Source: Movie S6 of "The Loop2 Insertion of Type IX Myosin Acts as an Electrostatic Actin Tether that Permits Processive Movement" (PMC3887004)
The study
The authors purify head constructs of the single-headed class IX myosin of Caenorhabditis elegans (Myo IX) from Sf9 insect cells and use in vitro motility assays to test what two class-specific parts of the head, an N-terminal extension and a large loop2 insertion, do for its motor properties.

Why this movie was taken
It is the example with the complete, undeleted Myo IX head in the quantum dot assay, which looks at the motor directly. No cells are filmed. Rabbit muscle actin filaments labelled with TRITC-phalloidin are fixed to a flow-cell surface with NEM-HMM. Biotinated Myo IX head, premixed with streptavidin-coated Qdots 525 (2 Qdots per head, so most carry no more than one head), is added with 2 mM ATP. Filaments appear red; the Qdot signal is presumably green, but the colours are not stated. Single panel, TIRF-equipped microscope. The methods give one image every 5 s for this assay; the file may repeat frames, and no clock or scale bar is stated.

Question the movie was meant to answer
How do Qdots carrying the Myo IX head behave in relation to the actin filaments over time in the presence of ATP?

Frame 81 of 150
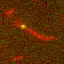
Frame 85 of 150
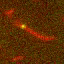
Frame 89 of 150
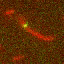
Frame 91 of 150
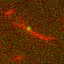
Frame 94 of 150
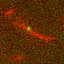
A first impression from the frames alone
One Qdot makes an uninterrupted, one-directional run on actin, visible in eight successive exposures. Seen: the contact sheets fall into 30 distinct images, each lasting about five movie frames, so with the stated 5 s interval the file covers about 150 s. The Qdot is present in eight consecutive images (frames 72, 77, 81-85, 89, 91-94, 96-98, 102 and 106-110) with no dark image. In the six images where it lies on actin it never moves back toward the loose end, while the opposite end holds its place. Established: a single myosin head normally leaves actin in every ATPase cycle. Inference: a retention mechanism, possibly loop2, keeps the head near actin through many cycles. This is one run, the head number is unknown, and there is no no-ATP control.

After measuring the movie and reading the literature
One motor-coated particle runs one way along actin
A fluorescent particle carrying a worm motor protein lands on an actin filament and moves steadily one way for about 25 seconds before vanishing, which is the behaviour the paper itself reports and plots.

What cannot be tested comes first. There is no Qdot movie without ATP or without loop2, heads per Qdot were not measured, and images come only every 5 s. The movie can show a run; it cannot show its cause.

The run is there. The file holds 30 real images, each shown for about five frames. A strong green spot is present in eight consecutive images, frames 71-110, and in none of the other 22. In the first two it lies off the filament ridge and is blurred. In the next six it is within 0.6 pixel of the filament and advances in 5 of 5 intervals toward the held end, 18.4 pixels in 25 s, while neighbouring filaments stay put. It is gone in the next image. Step sizes make an unbiased walk unlikely (p = 0.004); direction alone does not (p = 0.06). This is one Qdot.

In S7, where loop2 is kept and the N-terminal extension removed, 2 of 2 tracked arriving Qdots also move toward the held end. One runs for twelve images at 0.79 pixel/s, close to 0.74 in S6, then halts for the rest of the movie. The other moves at about a third of that speed, so speed is not uniform. Fainter streaks were not tracked.

Directed movement by Myo IX head is the best reading, and loop2 as a tether is the best mechanism, but the mechanism rests on the paper: loop2-deleted heads bind Qdots to actin without moving them, even in excess; their gliding speed falls with motor density; high salt makes the complete head density-dependent too; landing fits one motor for the complete head and two for the deletion, by a small margin. The deletion also removes a calmodulin site. The claim of one head is weaker than the stated 91%: among Qdots with any motor, a Poisson estimate gives 77% with one. Stepping and ATP-powered biased diffusion cannot be separated, and the authors leave both open. I therefore call the interpretation partly supported by pixels.

None of it is new. The tether is the title of the source paper, S6 is named in its text as the example, and Fig. 6 and Table 1 give population speed and run length, the head data credited to earlier work. All main figures were opened. What remains is the trace of one Qdot. The S7 halt and the looser filament end in S6 are single events with simple alternatives, a stuck Qdot and a lost anchor.

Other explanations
1. Unbiased 1D diffusion. For: 5 s sampling hides back-steps, five intervals, sign p = 0.06. Against: p = 0.004 by step size, and 2 of 2 tracked S7 Qdots move to the held end. About 0.04. ATP-powered biased diffusion is not excluded and is named by the authors.
2. Several heads on the Qdot. For: not measured. At 0.5 head per Qdot the paper's 91% with no more than one includes 61% with none; of Qdots with any head 77% carry one and 23% two or more (Poisson), and multi-head Qdots may be over-represented among visible runs. Half-pure preparations contain multimers (Fig. 2), although these did not bind or glide actin and preparations were pre-cleared. Against: no movement with excess loop2-deleted heads shows multiplicity alone is not enough for that construct. About 0.3.
3. Drift, flow or filament swing. For: the loose end swings and the S7 field drifts by about 2.5 px over the movie. Against: S6 fiducials stay put; S7 fiducials move about 0.6 px during a run of 47 px. About 0.02.
4. Repeated or compressed frames. Against: new position in each of six distinct images. About 0.01.

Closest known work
Nearest opened: PMC3887004, the source: same movie, same claim, population speeds and run lengths, same loop2 tether explanation. Left as new: only the trace of this one Qdot.
PMC9775386 (review, passages opened): says Liao et al. 2010 showed HUM-7 moving processively to the plus end and that the insert may tether it; no new data.
PMC2923604 (passages opened): successive steps of one-headed myosin V in an optical trap; other myosin and geometry; cites Nishikawa et al. 2006 for single-headed myosin IX.
Not opened: Liao et al. 2010 (J. Biol. Chem.) and Nishikawa et al. 2006. PMC3572960 (single-headed KIF1A, biased Brownian motion): only the opening seen, a check.

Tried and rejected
Absolute speed: no scale in S6. Pauses from alternating short and long steps: five intervals are too few. Motor-induced loosening of the filament: permutation p < 0.001 (brightness) and 0.0006 (position), but images are autocorrelated, the split was chosen after looking, and earlier excursions speak against it. Same speed in all runs: rejected, the second S7 Qdot is about three times slower. Counting heads from brightness: amplitude is steady but counts Qdots, not heads. S3 and S5: filaments change place in both, so gliding does not by itself need loop2; they do not test a single Qdot. The automatic S7 search of a check found only a static spot; the runs needed the filament kymograph.

